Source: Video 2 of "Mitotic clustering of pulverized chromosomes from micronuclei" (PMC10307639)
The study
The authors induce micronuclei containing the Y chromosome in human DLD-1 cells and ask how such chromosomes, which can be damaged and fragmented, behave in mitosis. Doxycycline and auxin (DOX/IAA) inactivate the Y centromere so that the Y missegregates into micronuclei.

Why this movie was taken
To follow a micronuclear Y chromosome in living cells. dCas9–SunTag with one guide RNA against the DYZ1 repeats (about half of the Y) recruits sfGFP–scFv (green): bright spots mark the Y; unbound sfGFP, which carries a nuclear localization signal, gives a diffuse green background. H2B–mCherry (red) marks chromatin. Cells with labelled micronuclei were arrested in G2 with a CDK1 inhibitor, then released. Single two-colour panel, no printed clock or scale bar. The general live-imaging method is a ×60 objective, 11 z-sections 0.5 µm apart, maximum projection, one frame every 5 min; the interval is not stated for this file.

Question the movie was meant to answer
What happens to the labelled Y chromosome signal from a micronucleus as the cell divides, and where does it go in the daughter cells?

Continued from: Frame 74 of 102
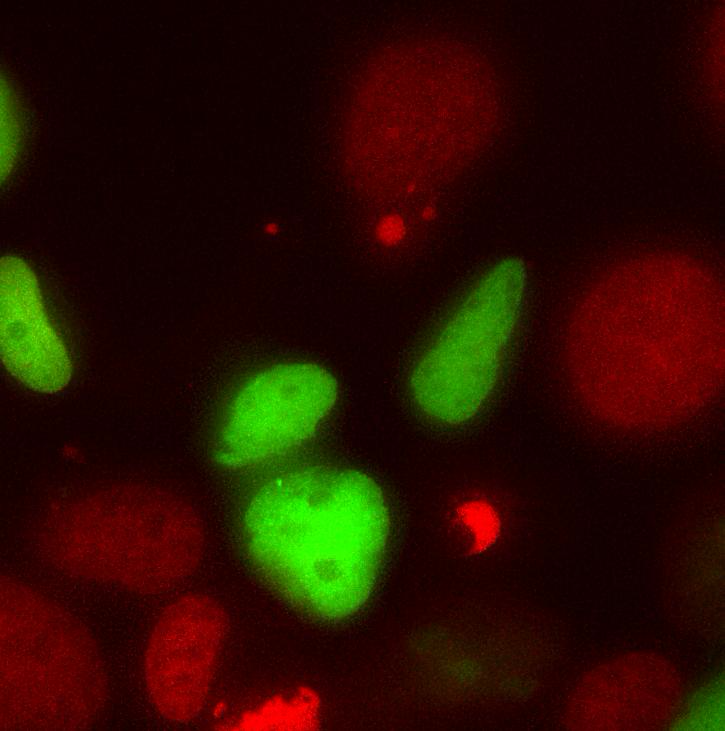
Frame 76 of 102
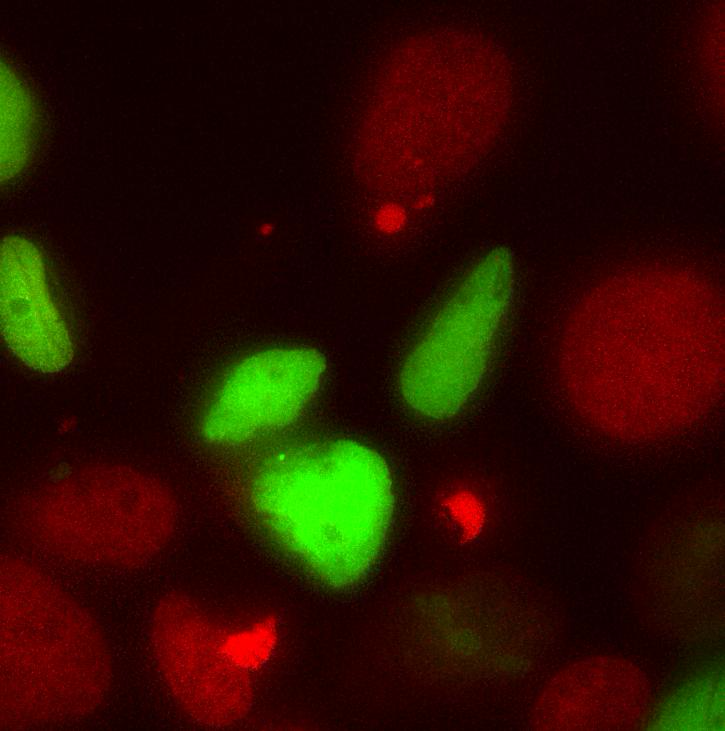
The lower cell stays in interphase as its nucleus thickens. Its lower-left edge becomes indented and the central sfGFP signal rises until it saturates the display, which by itself makes the two nucleolus-like patches look smaller and fainter; both can still be made out. sfGFP remains nuclear and no condensed chromosomes are evident, so cell forces or nuclear tilt explain the change better than mitotic entry. Its DYZ1 spot stays sharp at the nuclear margin.

In the Y-receiving daughter, the cleft is gone by frame 75, when a faint bright point marks the tip, and by frame 76 the tip is a blunt corner continuous with the nucleus. That favours a folded lobe over an abutting micronucleus, although overlap could hide a boundary. The sister retains sfGFP and still shows the dark oval near its narrow end that has been visible since about frame 70, probably a nucleolus.

The mitotic neighbour is probably segregating its chromosomes. Its H2B mass, ragged at frame 75, jumps by frame 76 to a compact wedge lying against a separate interphase nucleus, as one anaphase set would; the partner set is out of the field.

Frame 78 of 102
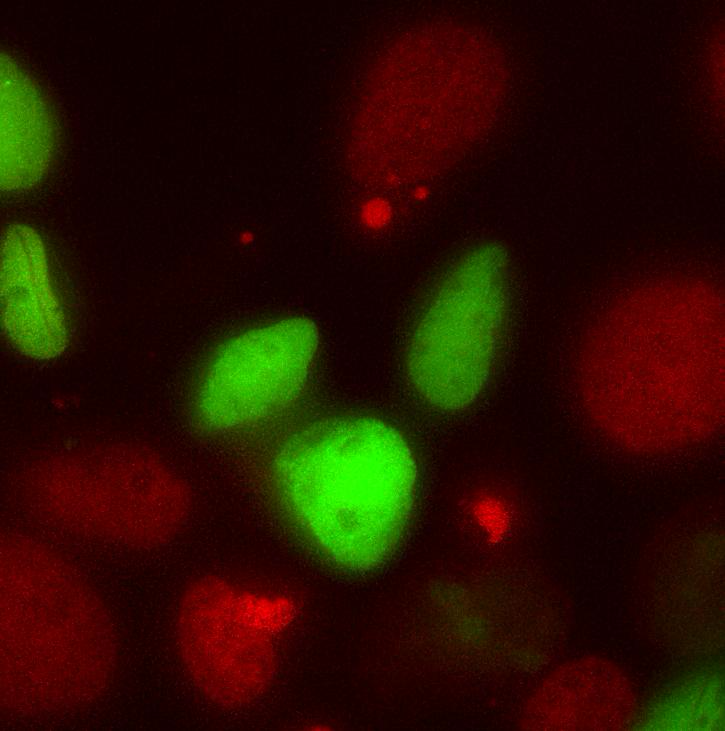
The lower cell remains in interphase. Its nucleolus-like patches become clearer from frame 77, and by frame 78 two stand out, while the indented margin smooths and NLS-tagged sfGFP stays nuclear. The nucleus was therefore changing thickness or tilt, with its nucleoli masked rather than dissolving. Its DYZ1 spot sits at the extreme nuclear edge in frame 77 and disappears in frame 78, most likely out of focus again.

The Y-receiving daughter rounds into a smoother oval and its former tip shows no cleft or separate body. This modestly favours a lobe that has been drawn back into the nucleus, but no DYZ1 focus is visible to show whether the Y went with it. Its sister broadens and its dark oval becomes faint, probably through turning or focus, since it had kept its place for several frames.

The neighbour's H2B mass opens into a ribbed bar with knobbly edges, resembling condensed chromosome arms seen along a late anaphase or telophase set. A small H2B rim also enters at the field edge at frame 77 and could be the opposite set.

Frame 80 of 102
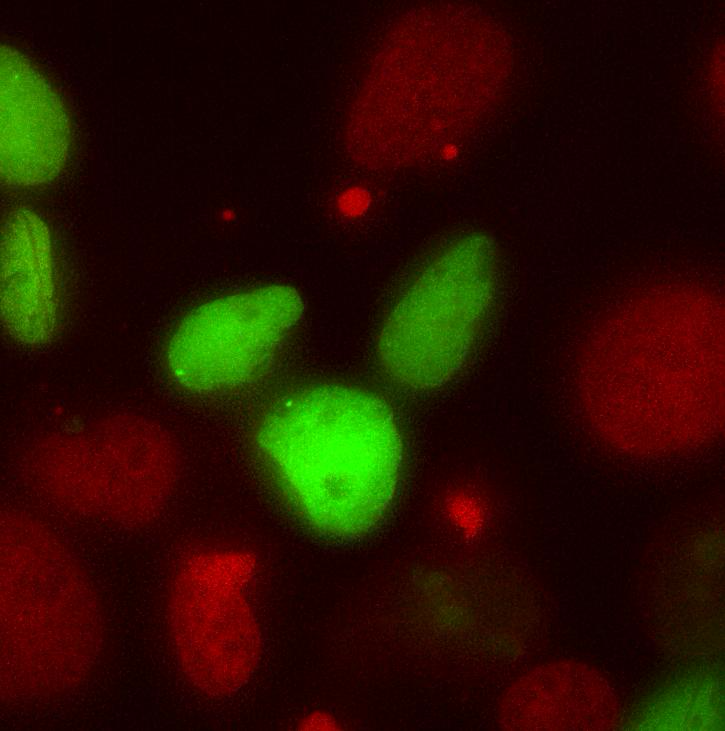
The Y-receiving daughter still holds probable DYZ1 DNA at its nuclear periphery. By frame 80 a bright focus with a fainter neighbour reappears at the rounded end of its nucleus, against or just inside the margin, with no cleft or separate compartment. This fits Y DNA kept together within the main nucleus and modestly strengthens incorporation, though an overlapping micronucleus is possible and neither fragmentation nor completeness can be judged. The lower cell's DYZ1 spot returns over the same frames, so a shift in focus probably explains both. The sister shows no distinct focus.

The Y-receiving nucleus becomes pear-shaped with an indented side, and the lower cell's nucleus turns concave along one edge, probably under cell forces. Both retain sfGFP, and a clear nucleolus-like patch keeps the lower cell in interphase.

The neighbour's ribbed H2B bar softens and dims into a cap over the interphase nucleus beside it, as chromatin does when a daughter decondenses in telophase. A second bright H2B body rises into view at the field edge at the same time, the likely sister, which supports the mitotic reading.

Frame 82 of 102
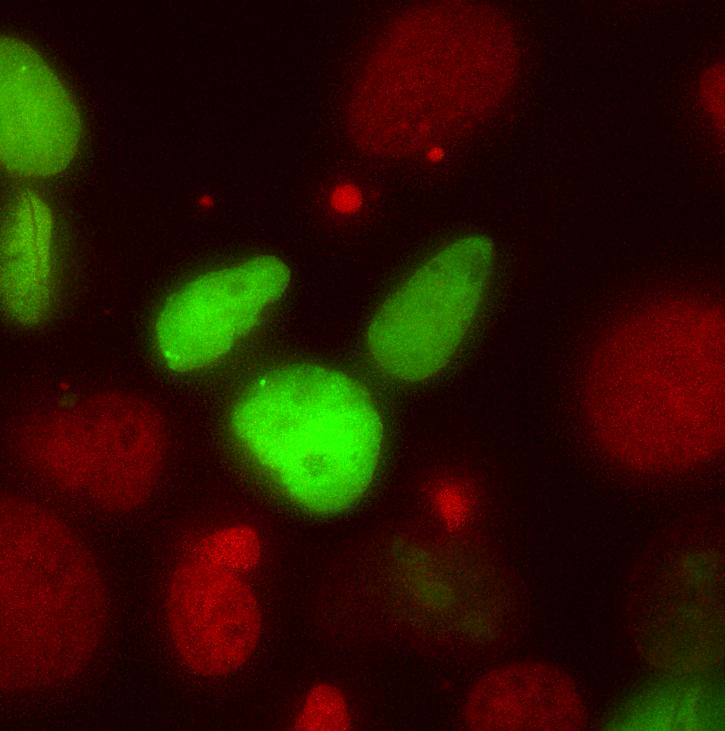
The Y-receiving daughter keeps its probable DYZ1 DNA as a tight cluster inside one end of its nucleus. The focus and its faint neighbour become a short streak at frame 81, then at least two adjoining foci by frame 82, all within the sfGFP-filled outline and with no cleft. The cluster's persistence through these changes argues for tethered chromatin, seen at changing angles or shifting locally, rather than DNA dispersing. Incorporation into the main nucleus gains a little support, but linked fragments and one unfolded Y still look alike. The sister again shows no distinct focus, and the dark oval near its narrow end is clear again, so it is probably a nucleolus.

The lower cell's concave edge relaxes while its nucleolus-like patch and DYZ1 spot persist, so that indentation was a reversible deformation of an interphase nucleus.

In the neighbour, the H2B cap rounds into a smooth, still bright body pressed against the older interphase nucleus, while its likely sister at the field edge enlarges into a similar smooth body. Two small, bright, rounding masses fit daughters rebuilding nuclei after mitosis.

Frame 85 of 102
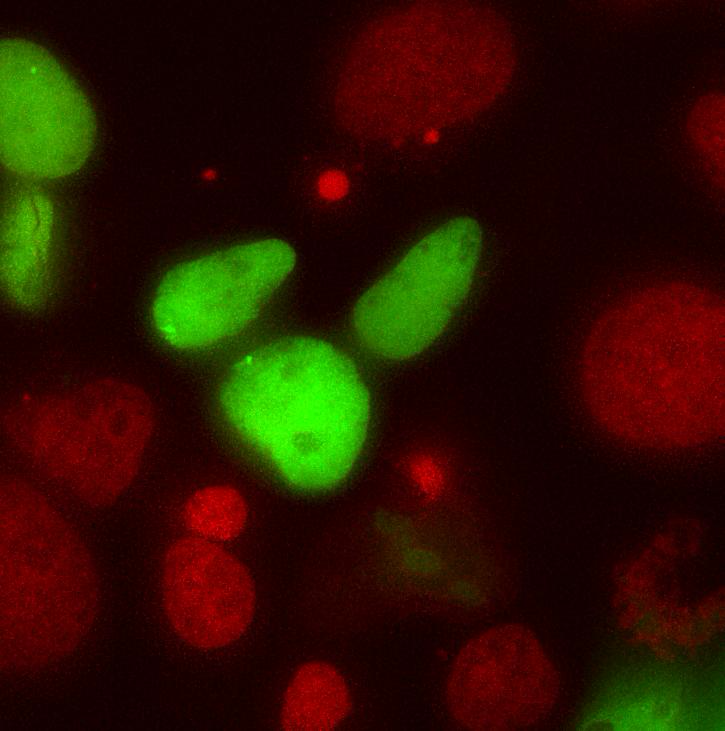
The Y-receiving daughter keeps its probable DYZ1 DNA as a tight cluster inside the same end of its nucleus. The foci rearrange slightly between frames, with two or three adjoining points in frame 85, but do not spread, while the main-nucleus Ys in the lower and upper-left cells appear as one compact spot or nearly so. This patchier signal suits clustered fragments, a more unfolded Y or two inherited sister copies. The sister still shows no clear focus.

The large sfGFP-poor neighbour to the lower right enters mitosis. Its H2B turns grainy at frame 83, resolves into condensed chromosomes at 84 and forms an open ring by 85, as in prometaphase when chromosomes surround the forming spindle. Its faint sfGFP patches, probably nucleolar, fade over the same frames. No DYZ1 spot is visible in it.

The neighbour's smooth H2B body rounds up and parts from the older nucleus below it, so it is a separate small nucleus, most likely a new daughter's. The matching body near the field edge grows in step.

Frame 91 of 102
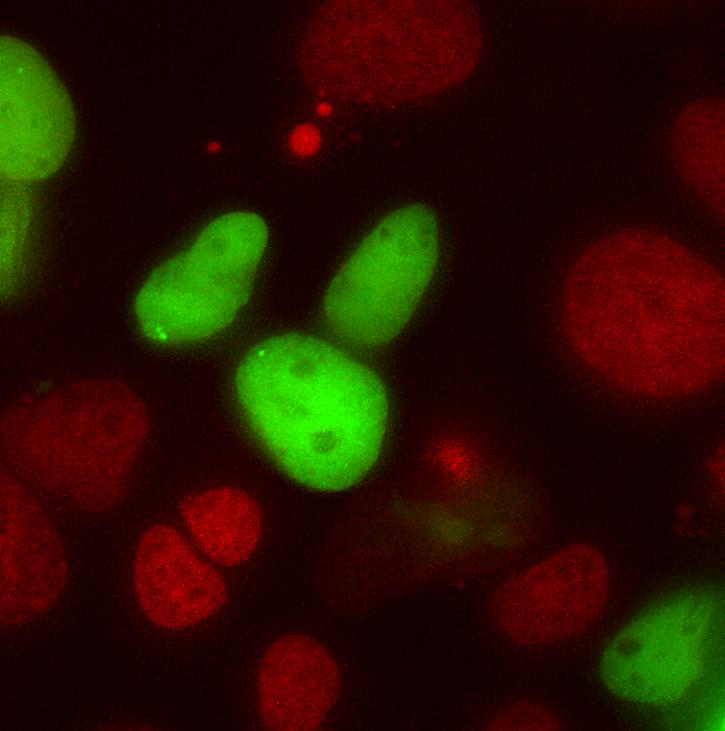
The Y-receiving daughter holds its probable DYZ1 DNA as a stable cluster. Two or three adjoining foci stay at the same nuclear end in every frame, even as the nucleus develops a waist and swings away from the lower cell. Their fixed place through this bending suggests chromatin tethered near the envelope. The lower cell's main-nucleus Y remains one compact spot in the same frames, so focus alone is unlikely to explain the patchiness; clustered fragments fit, as does an unfolded Y. The sister again shows no distinct focus.

The lower cell's nucleus smooths and a second nucleolus-like patch becomes distinct, so it remains in interphase.

The neighbour's two new daughter nuclei expand in early G1. The small body against the older nucleus and the matching one near the field edge reach nearly equal size, lose brightness and gain interphase texture, as decondensing sisters should. The older nucleus between them was in interphase throughout, so it is a bystander, not the sister. The prometaphase cell moves largely out of view before any anaphase is visible, so its outcome is unknown.

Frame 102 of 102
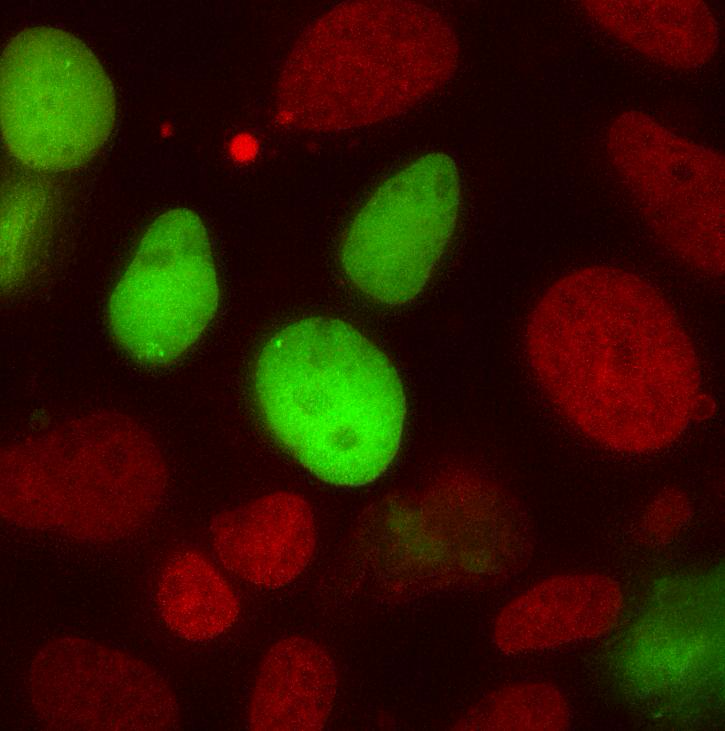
The Y-receiving daughter keeps its DYZ1 DNA in one territory at the same end of its nucleus, now resolved into roughly four to six fine foci from frame 93 onward rather than the two or three I counted before. They shift slightly but stay grouped as the waist relaxes into a pear shape, so something probably holds them together. The lower cell's Y stays one compact spot throughout, which makes focus an unlikely cause and favours clustered fragments, though an unusually unfolded Y could still look beaded.

The foci lie within the sfGFP-filled outline with no visible boundary, so incorporation into the main nucleus is the likeliest end state. The sister still shows no focus, so the visible Y signal went to one daughter and stayed clustered. Missing or unlabelled pieces cannot be excluded.

The lower cell remains in interphase with nucleolus-like patches. At the left edge, a neighbour condenses its H2B-marked chromosomes by frame 93 and is out of view by frame 100, outcome unseen.

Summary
A chromosome without a kinetochore cannot attach to the spindle, so its inheritance depends on where it lies at division. If frames are 5 min apart (unconfirmed here), the middle cell starts in interphase with DYZ1 foci in a micronucleus. By frame 5 (about 20 min), it loses nuclear and micronuclear sfGFP, so both envelopes have probably opened. The Y condenses into a beaded rod, then one compact spot. By frame 17 (about 80 min), most chromosomes form a ragged metaphase plate, but the Y stays off it. Anaphase is visible at frame 22 (about 105 min), and all visible DYZ1 signal goes to the nearer daughter. By frames 32–34 (about 155–165 min), nuclear sfGFP exceeds cytoplasmic sfGFP in both daughters, so their envelopes have resealed and import has resumed. DYZ1 signal is lost around frames 33–42, then recurs from frame 43 as a point at the Y-receiving nucleus's edge. It resolves into adjoining foci by frame 65 and about four to six grouped foci from frame 92 to the end (about 8.4 h).

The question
The movie answers this partly. Inheritance is clear: the visible micronuclear Y signal stays together through mitosis (frames 5–22) and passes to one daughter (frames 23–30), while its sister never shows a distinct focus. The likeliest end state is incorporation into the main nucleus, since the foci lie within its sfGFP-filled outline and move with it (frames 80–102). However, the signal is lost in between and an overlapping micronucleus cannot be excluded. Clustered fragments are favoured because the lower cell's main-nucleus Y remains one compact spot, but that cell did not divide, so it is not matched for cell-cycle stage. An unfolded Y, or two sister copies inherited together, could look similar. DYZ1 marks only about half of the Y, so unlabelled pieces could have gone elsewhere.

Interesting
1. The cell enters anaphase with the Y still unaligned. The Y probably lacks a kinetochore to signal to the spindle checkpoint. In another human cell line, most chromatids from micronuclei misalign and fail to activate this checkpoint [PMC6051344]. I am fairly confident of the event, less of the reason here. Imaging MAD1 or BUBR1 on the Y, and timing mitosis with and without DOX/IAA, would test this.

2. The inherited Y keeps a beaded, grouped pattern at one nuclear end for many frames while the nucleus bends and turns. Persistent linkage, tethering near the envelope or altered chromatin could explain this. The pattern is convincing, the cause a guess. Lamin and 53BP1 labelling, whole-Y FISH in the same cell, and depletion of candidate tethers such as CIP2A–TOPBP1, which acts on broken mitotic chromosomes in other work [PMC9288427], would help.

3. The compact Y splits into two foci just as the other sister chromatids part (frames 21–22), yet both go to one daughter. The Y's sisters may have lost cohesion with nothing to pull them apart, which would give that daughter two copies; rearranging fragments could look alike. I am confident of the split, not of its cause. A single-copy Y locus label, or counting Y copies by FISH in both daughters after imaging, would separate these.

